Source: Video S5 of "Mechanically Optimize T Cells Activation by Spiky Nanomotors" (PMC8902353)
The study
The authors make Janus particles, spiky palladium nanospheres (about 215 nm across, spikes about 40 nm) coated on one side with a thin gold layer. Hydrogen peroxide, decomposed at the particle surface, is the intended fuel. They ask whether such particles affect cultured Jurkat T cells (a human T cell line) through mechanical cues.

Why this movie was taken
Other movies film the particles without cells; this one films them in cell culture medium with Jurkat T cells, with 0.165 mM hydrogen peroxide added. The text describes the medium as a non-ionic, iso-osmotic dielectrophoresis (DEP) medium. One transmitted-light greyscale panel, no fluorescent marker, apparently on an inverted Nikon Ti2-A microscope (40x objective given for the motion videos). It opens with a title card. Scale bar 10 µm. No clock is printed; frame interval and real duration are not stated for this movie. Nothing in the frames labels which specks are the particles.

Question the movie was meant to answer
How do the particles behave in the medium and around the cells when fuel is present?

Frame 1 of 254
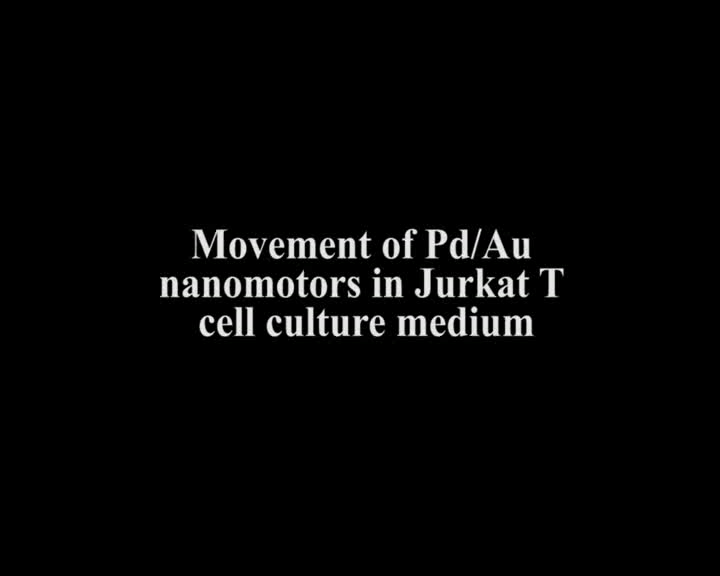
The system pairs Jurkat cells, a human leukaemic T cell line that grows in suspension as roughly round cells about 10 µm or more across, with Pd/Au Janus particles some fifty times smaller. T cells sense force as well as chemistry: in other work, load on the T cell receptor, on integrins or on mechanosensitive channels such as Piezo1 feeds into calcium entry and activation, which is why a moving, spiky particle touching the membrane might matter.

The particles are meant to decompose hydrogen peroxide at their metal surface into water and oxygen, with the two unlike faces setting up a gradient that drives motion. A non-ionic medium should favour any self-electrophoretic drive, since salt usually weakens it. Thermal motion alone also jostles particles this small, so movement by itself will not prove propulsion. The cells complicate the fuel too: peroxide is a redox signal and a stressor for T cells, and their catalase and peroxidases probably consume some of it.

The movie will test how particles move in the medium and whether they meet or stick to cells. For now only the title card is shown, so the state of neither cells nor particles can be judged yet.

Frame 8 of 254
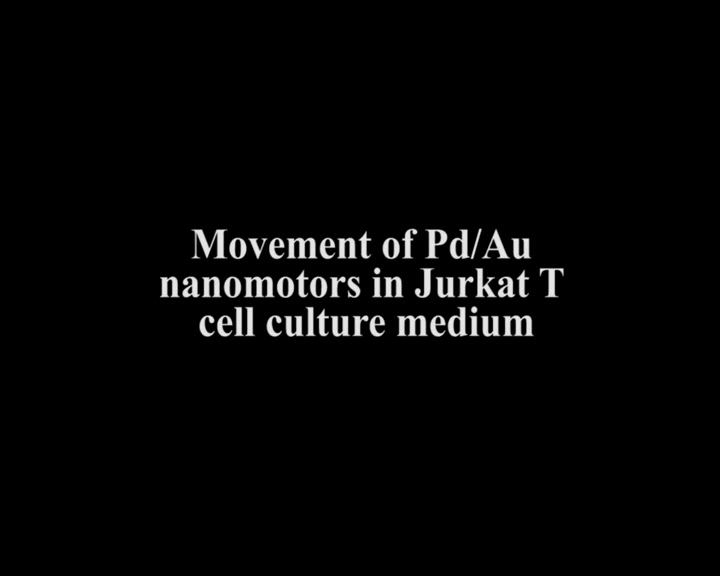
The Jurkat cells and the Pd/Au particles have not come into view yet: the title card is still up and unchanged, so nothing can be said about cell health, particle motion or contact between them. These frames also should not be counted as observation time, because the card tells us neither how long the cells had already been sitting with peroxide and particles, nor how much fuel was left, when filming began. That matters for reading what follows, since peroxide at this dose is probably being drawn down by both the metal surfaces and the cells' own enzymes from the moment of mixing.

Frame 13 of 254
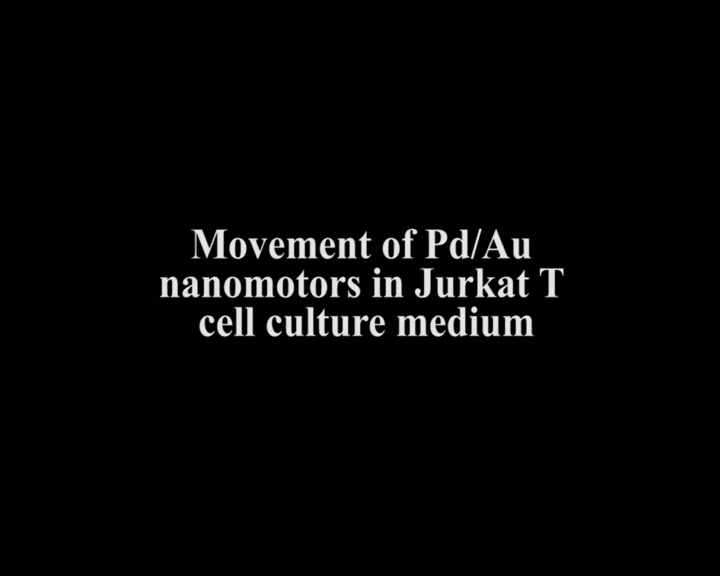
The Jurkat cells and the Pd/Au particles are still hidden behind the unchanged title card, so this interval adds no evidence about cell state, particle motion or contact between the two. The card's wording promises movement in Jurkat culture medium, but that is the authors' description, not something the movie has shown yet.

When the cells appear, their outlines will be the first thing to read: smooth, round, refractile cells would suggest intact membranes and volume control in the non-ionic medium, whereas blebbing, swelling or shrinkage would point to stress from peroxide, the low-salt medium or the particles. For the particles, the useful comparison will be between specks in open medium and specks at a cell surface, since all specks drifting together would mean bulk flow rather than propulsion.

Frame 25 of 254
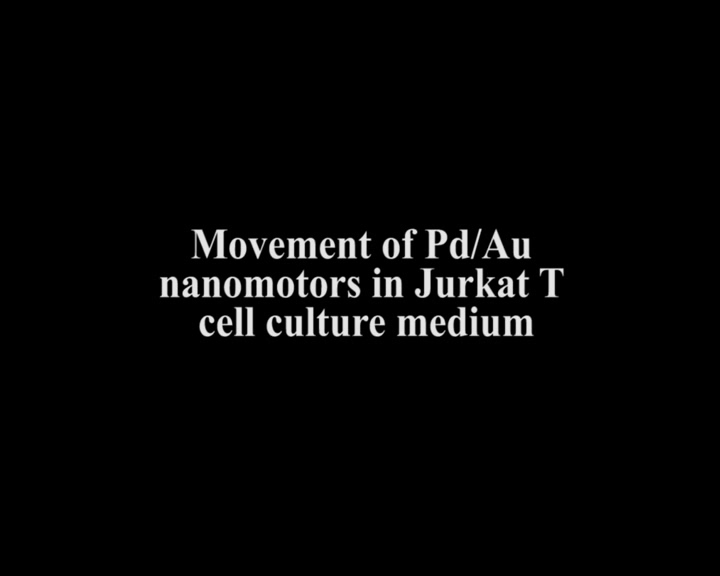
The Jurkat cells and the Pd/Au particles are still out of sight behind the unchanged title card, so the system shows no new behaviour and no cell response can be inferred.

One point in the card's wording does affect the biology: it says "culture medium", whereas the text describes a non-ionic DEP medium. Ordinary T cell medium is salty and usually contains serum, whose proteins coat metal particles and change how they stick to membranes, while its ions weaken self-electrophoresis. A non-ionic, iso-osmotic medium would protect cell volume in the short term, but it would also alter the ion gradients T cells use, including the calcium entry that a mechanical stimulus would be expected to trigger if calcium is scarce outside. The movie alone cannot settle which composition applies.

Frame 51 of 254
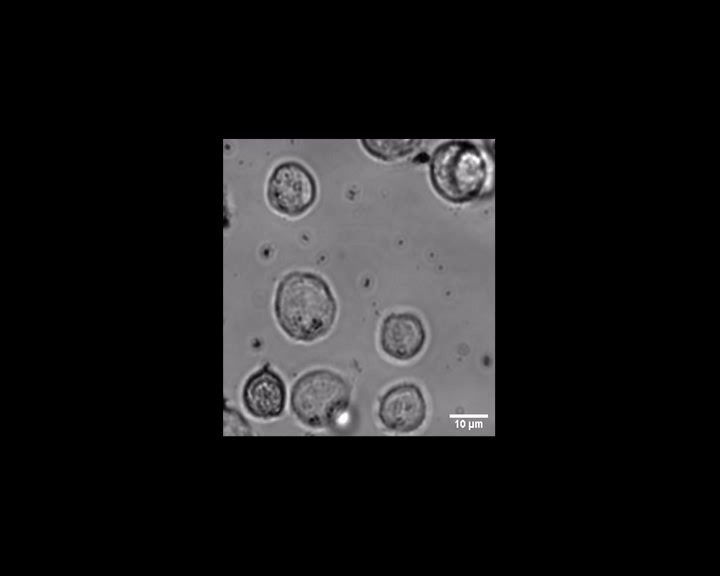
The Jurkat cells are now visible, and most look intact: they are rounded, about 11 to 18 µm across, with continuous edges and granular cytoplasm, so they have broadly kept their volume in this medium. The size spread could reflect cell-cycle stage, since cells grow before dividing, or some swelling. Two cells differ. One has a large clear compartment pushing its contents aside, probably a vacuole or a bleb seen end-on, which suggests stress or degeneration. Another is small and dark with a pointed projection, which could be a membrane protrusion or attached debris. With no earlier view, neither can be blamed on peroxide or particles.

Dark specks lie scattered between cells, and several clumps far exceed one 215 nm particle, so they are probably aggregates, though debris is possible. The dark granules in two large cells could be particles on the surface, particles taken up, or ordinary vesicles. One still view cannot show propulsion.

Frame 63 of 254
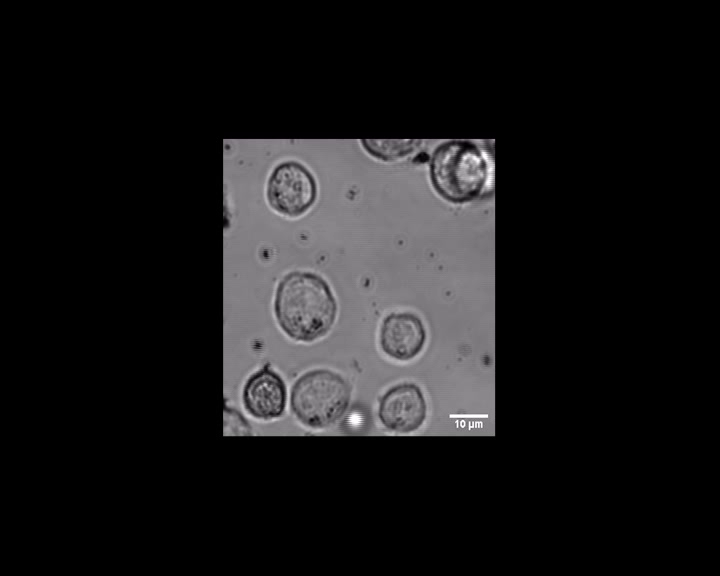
The Jurkat cells hold still while the largest apparent movement comes from a bright, rounded, out-of-focus object beside the lower large cell, whose image jumps about 3 µm along and away from the cell in essentially one step. The transmitted light changes in that same step, by 2 to 3% in cell-free medium some 18 to 40 µm away, so the jump may come from a disturbance of the light path or of the liquid above rather than from an object travelling. It could be a floating aggregate, a released vesicle or other debris.

Several dark clumps in open medium shift by about half a micrometre or less in differing directions, as thermal jostling would produce, while many small specks stay put, probably stuck to the glass; this argues against bulk flow at their level. With the bright object off it, the lower large cell's membrane looks intact and its dark granules remain, less crowded, so some of the earlier darkness probably came from the object's shaded rim. At the upper-left cell a small speck just outside the edge moves into its bright rim. That is a possible particle contact, although it may be slipping past beneath the rounded cell.

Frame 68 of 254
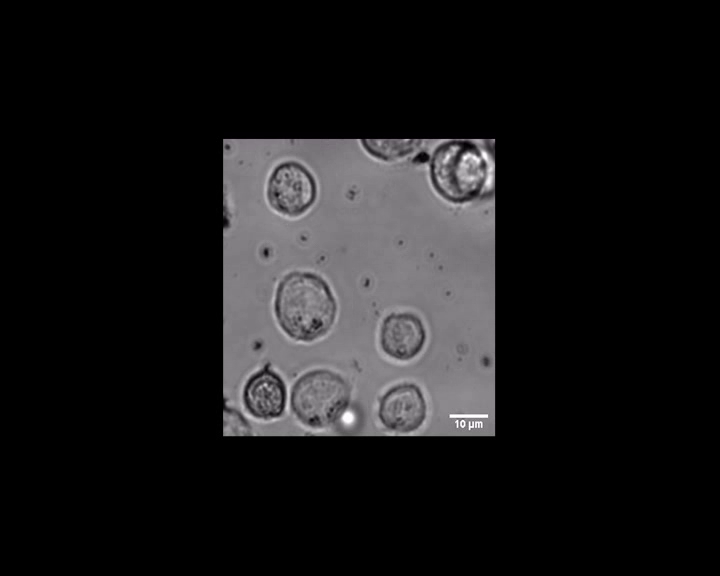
The bright body beside the lower large cell reverses, its image moving about 1.7 µm back toward the membrane, but the light in distant cell-free medium swings back in the same update. Two matching swings make a vibration of the light path or of the overlying liquid a better explanation than thermal wandering, a fluctuating current or a tether to the cell. Its blurred rim again meets the cell's outline, but because it is out of focus it may lie well above or below the membrane.

A few dark clumps and a faint ring-shaped object shift by roughly half a micrometre in different directions, while most small specks remain fixed. These clumps are the bodies that can speak about particle motion. Wandering does not exclude propulsion: a free 215 nm particle should tumble within milliseconds, so fuel would show mainly as enhanced random motion, which needs a no-peroxide comparison to detect. The Jurkat cells keep their shape, with no deformation or blebbing; the small speck remains within the upper-left cell's bright rim.

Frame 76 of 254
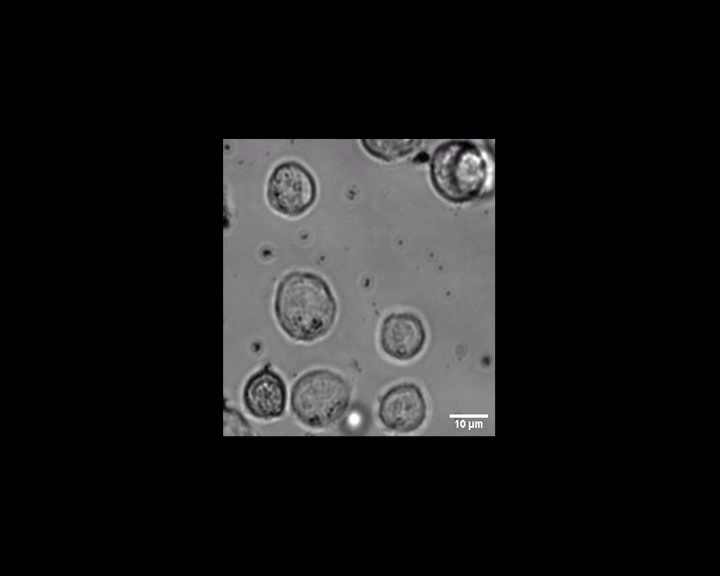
The bright body by the lower large Jurkat cell keeps swinging along nearly the same line: its image moves about 1 µm toward the cell, then roughly 2.5 µm out, leaving its bright centre clear of the membrane. The transmitted light swings in step in cell-free medium tens of micrometres away, so these reversals are probably an optical or mechanical vibration, and their size says nothing about how fast a particle diffuses or is driven.

The dark clumps shift by about half a micrometre or less in differing directions and remain the usable record of free motion; thermal jostling or weak peroxide-driven motion could produce it. The small speck at the upper-left cell can no longer be told apart from the cell's edge, so it may be lodged there, lie underneath, or have left focus.

The dark granules in the two large cells barely move, which suggests they are held in the cytoplasm or at the membrane. The cells otherwise show no visible change, with no new blebbing or spreading.

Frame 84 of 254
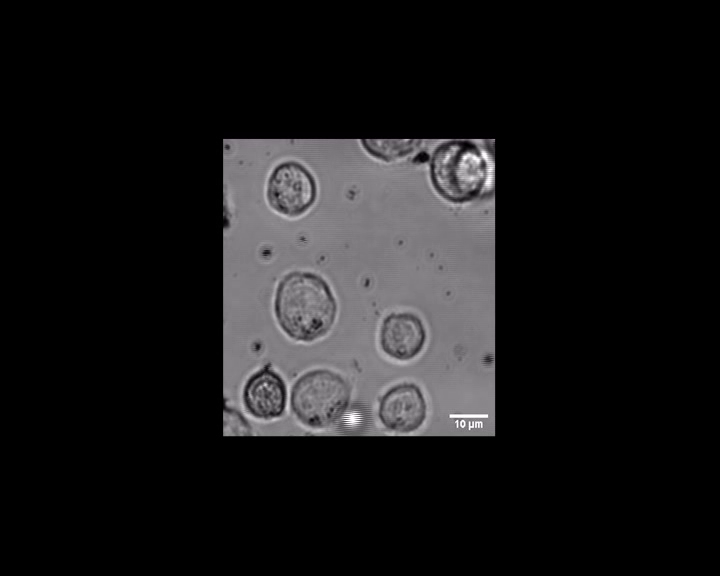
The loose clumps keep jittering independently around quiet Jurkat cells. The clump between the two upper-left cells moves almost 1 µm, while the clump near the medium's far edge moves about 0.7 µm in nearly the opposite direction. Opposed steps of similar size argue against a shared current and fit thermal motion of unattached bodies, although peroxide-driven enhancement could look the same.

The bright body hardly moves at first, then starts back less than 1 µm toward the lower large cell; its striped look comes from two moments blended in one frame, not from a change of shape. The background light again turns with it, so its motion should be kept apart from that of the clumps.

Most specks between the cells stay fixed, probably held by adhesion to the glass, so attachment may govern who moves more than fuel does. The Jurkat cells keep their outlines and granule positions, and no speck can be seen separately at the upper-left cell's edge.

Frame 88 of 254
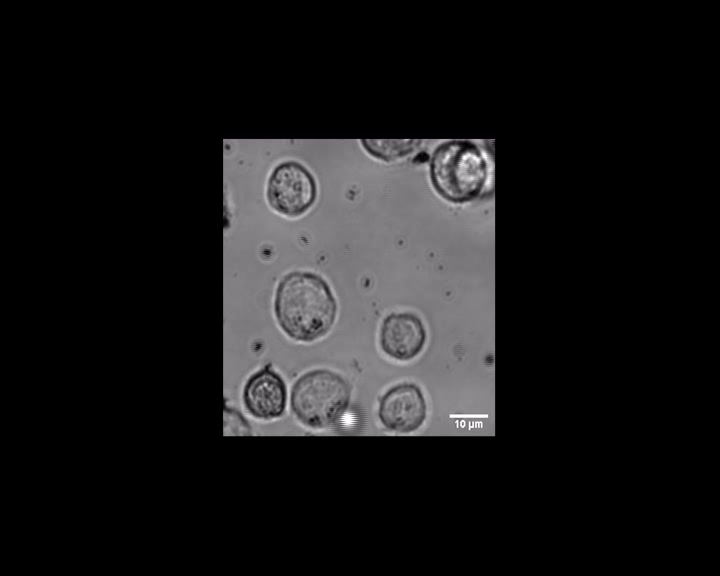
The Jurkat cells are still quiet, while the unattached clumps make another round of small, uncoordinated steps. The bright body beside the lower large cell completes a second swing inward, about 1 µm closer, at about the same spacing as the swing before and again together with the background light; this regularity fits vibration rather than wandering. The clump at the medium's far edge shifts about 0.4 µm the opposite way. The two specks beside the nearer small cell stay put, as if stuck to the glass or to that cell.

The membrane shows no indentation where the bright body's image overlaps it, but that overlap does not establish contact. Little would be expected from a real contact either: by Stokes drag, a free 215 nm particle moving at a few micrometres per second would push with only about 10 femtonewtons. In other work, T cell receptor triggering involves forces of piconewtons. A mechanical effect would therefore probably need adhesion, spike contact or many particles, and any resulting calcium signal would be invisible here.

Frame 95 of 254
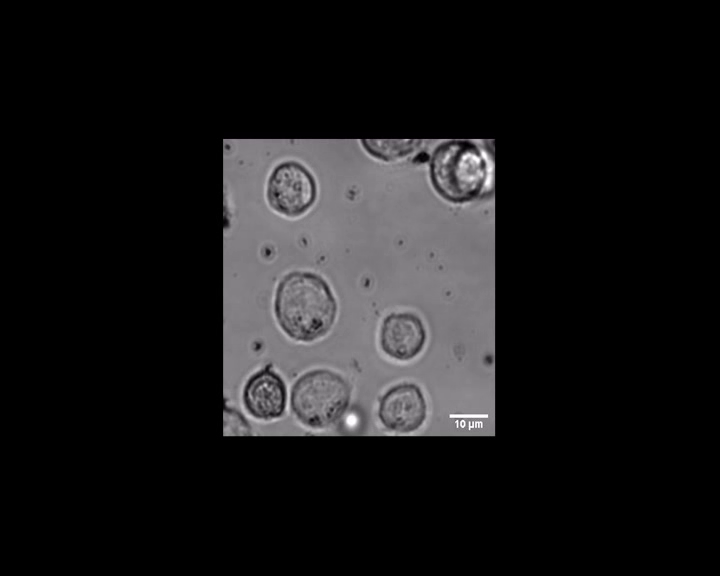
The Jurkat cells stay quiet while the unattached bodies take another round of small, unshared steps. The bright body beside the lower large cell pauses, then swings about 1 µm away from the membrane, with the background light changing again. Its core looks smaller, as it did on earlier outward swings, so the size change probably belongs to the same cycle and need not mean movement in depth.

A faint small speck in the open medium shifts by nearly 1 µm, while darker specks nearby stay fixed. It is a better candidate for a single free particle than the clumps, which move only about 0.2 to 0.4 µm. Smaller bodies diffuse faster, so thermal motion alone could produce this contrast; peroxide need not be driving it.

The small pointed cell is the least firmly held: its body has crept about 0.2 µm since the cells came into view, while specks on the glass have not, and its projection leans a few tenths of a micrometre. The dark granules in the two large cells keep their places, with no visible uptake or release.

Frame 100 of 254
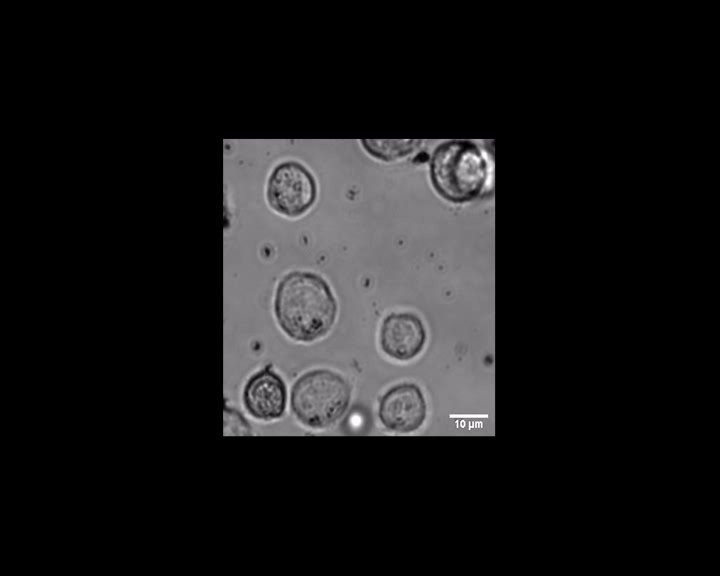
The free particles and clumps keep wandering independently around the quiet Jurkat cells. The faint small speck in open medium moves about 1 µm, and the nearby clumps shift by less than half a micrometre, with no common direction. Such differences fit thermal motion of bodies of different size.

The bright body by the lower large cell makes one further outward step of about 1 µm, roughly opposite to the speck, then pauses. It is back at the outer end of its swing for the third time, at even spacing, and the background light is there too, so the step is neither steering nor chance repetition but part of a regular vibration. An oxygen bubble is an unlikely identity for it: fully splitting 0.165 mM peroxide yields only about 0.08 mM oxygen, which should stay dissolved. An out-of-focus aggregate, vesicle or other debris fits better.

The cells keep their outlines and granules and neither spread nor bleb, so these bodies cause no visible mechanical response, though early signalling would not show here.

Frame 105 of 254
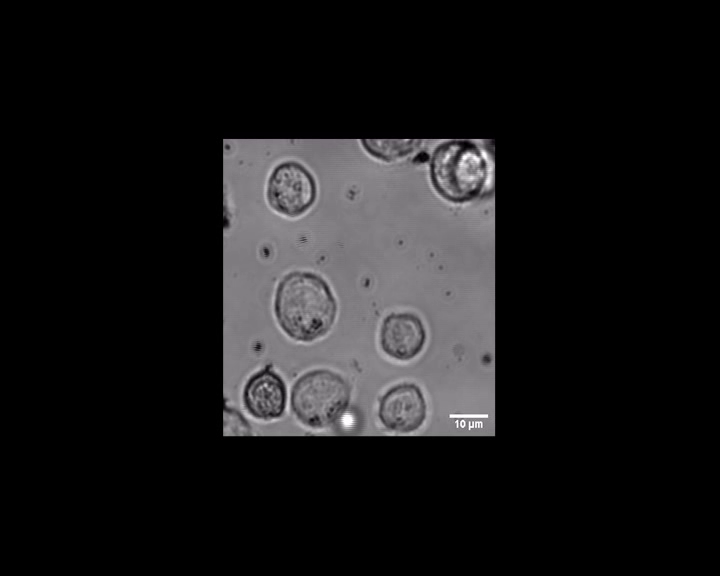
The loose bodies take another step around the quiet Jurkat cells. The bright body's image moves about 2 µm back toward the lower large cell in one update, then nearly holds with its core over the cell's edge. This is the next return of its regular swing, and the background light reverses with it.

In that same update the clump at the medium's far edge and the faint ring-shaped object beside it shift roughly half a micrometre the same way. If the vibration also stirs the liquid slightly, some of this could be passive drag. The match is not reliable, however: these clumps did not follow the earlier, equally large swings, and the clump above the pointed cell moves slightly the other way, so chance agreement is as plausible. Neither reading requires peroxide.

The cell's edge shows no dent where the bright core overlaps it, so the two probably lie at different depths. Its dark granules keep their places, and no cell blebs or spreads.

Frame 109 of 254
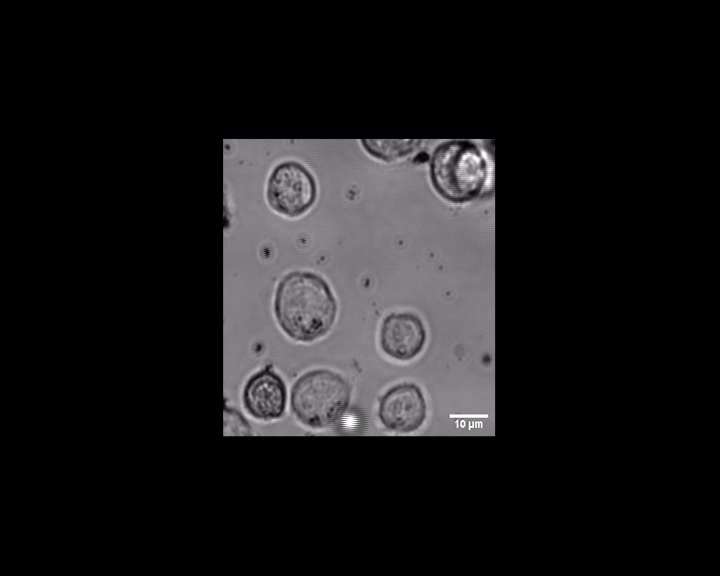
The Jurkat cells stay quiet, and the loose bodies make only small steps, so no new contact or response appears. The bright body at the edge of the lower large cell holds nearly still, then begins a shift of roughly half a micrometre away from the membrane, the start of another outward swing. The cell's outline and dark granules do not follow it, so nothing ties the two together.

The clump above the pointed cell moves about 0.3 to 0.4 µm, but the clump at the medium's far edge barely moves. The agreement seen in the previous update is therefore not repeated across the field, and independent thermal jostling remains the simplest reading for the clumps.

In the degenerating-looking cell, the contents around the clear compartment seem to shift very slightly while its outer edge stays fixed. This thick, out-of-focus cell also brightens and dims with the swinging light, so the change is probably optical, with at most slight passive jostling of loosened cytoplasm.

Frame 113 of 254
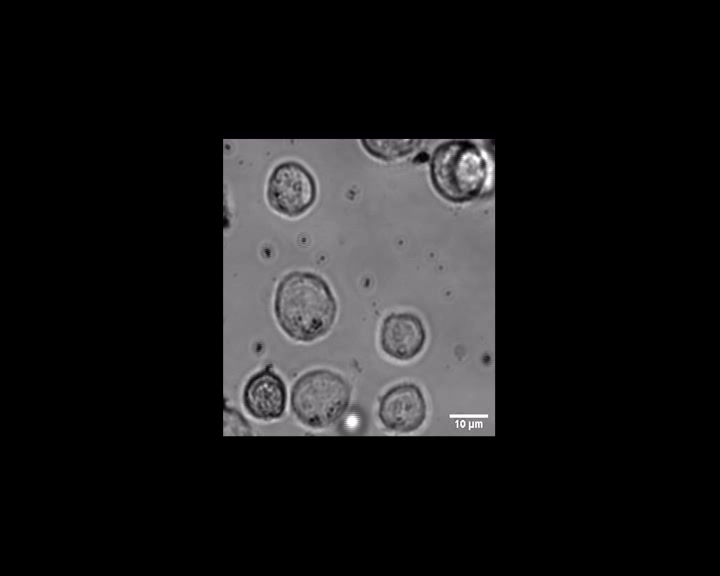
The loose bodies finish one small step and then hold, while the Jurkat cells stay quiet. The bright body completes its move of about half a micrometre away from the lower large cell. This outward swing reaches about 1 µm less far than the three before it, as a vibration that is dying away would, and the cell's edge and granules again stay behind. The two clumps between the upper-left cells move about a quarter to a third of a micrometre in roughly the same direction, but the far-edge clump hardly moves. A weak local flow or chance could explain this; neither points to peroxide-driven motion.

The faint small speck in open medium is more informative: it shifts slightly and fades to a blur while its fixed neighbours stay sharp. It has probably moved out of the focal plane, as a body free in three dimensions would, whereas the sharp specks keep both position and focus, as if held on the glass. Sideways tracks therefore miss part of the free bodies' motion. The vacuolated cell shows no clear further internal shift.

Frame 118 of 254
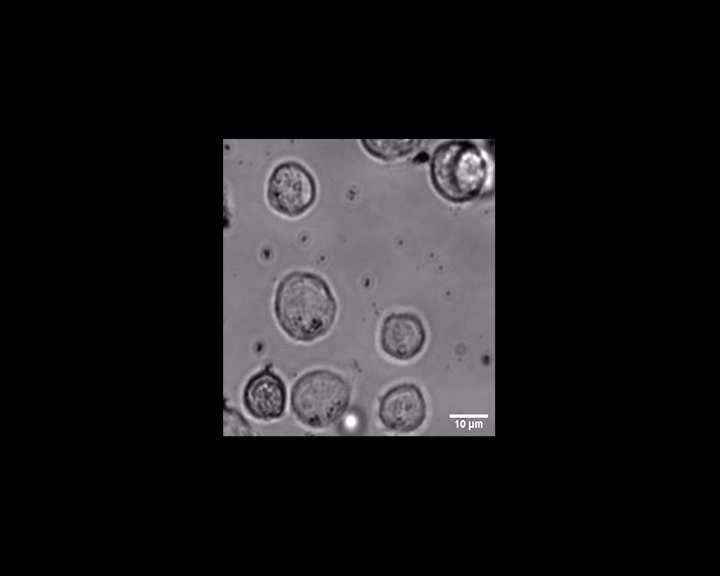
The loose bodies make another small, uncoordinated step around the quiet Jurkat cells. The two clumps between the upper-left cells, which moved together last time, now part: each shifts about 0.3 to 0.5 µm, one toward the large cell below and the other away from it. Neighbours moving apart weaken the local-flow reading and favour independent thermal jostling. The blurred small speck moves about 0.7 µm without regaining focus. The bright body returns only about 0.3 to 0.4 µm toward the lower large cell, another turn of its weakening vibration rather than a step of its own.

Diffusion can account for the steps of the clumps and speck. A free 215 nm sphere in water should spread about 1 µm sideways in 0.1 s and about 3 µm in 1 s, and aggregates or bodies close to the glass less. Without the update interval, these displacements cannot be turned into evidence of fuel-driven motion. The stuck specks keep their places, and no Jurkat cell visibly changes its outline or granules, so no mechanical response to the particles is seen.

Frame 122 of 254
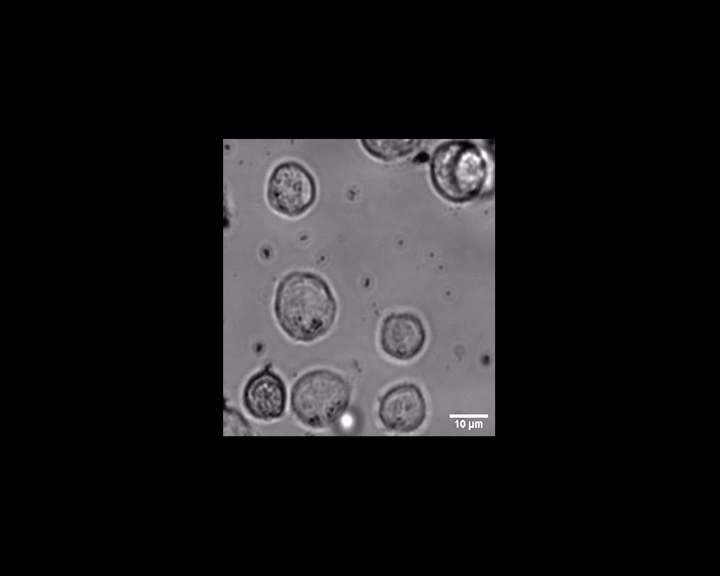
The loose bodies hold their places for most of this interval, then move in a single update while the Jurkat cells stay quiet. The bright body's image swings about 1 µm back toward the lower large cell, in time with the background light, and its blurred rim overlaps the edge again without denting the membrane or shifting the dark granules inside.

In the same update the faint blurred speck moves about 0.7 µm and the two clumps between the upper-left cells only about 0.1 to 0.3 µm, while the far-edge clump hardly moves. The vibration therefore does not carry all free bodies with it, and thermal jostling remains sufficient.

The smaller of those two clumps also changes from a compact dot to a tilted streak, having already turned several times. It may be an elongated aggregate of two or more particles tumbling, which thermal motion alone would cause. No cell responds visibly.

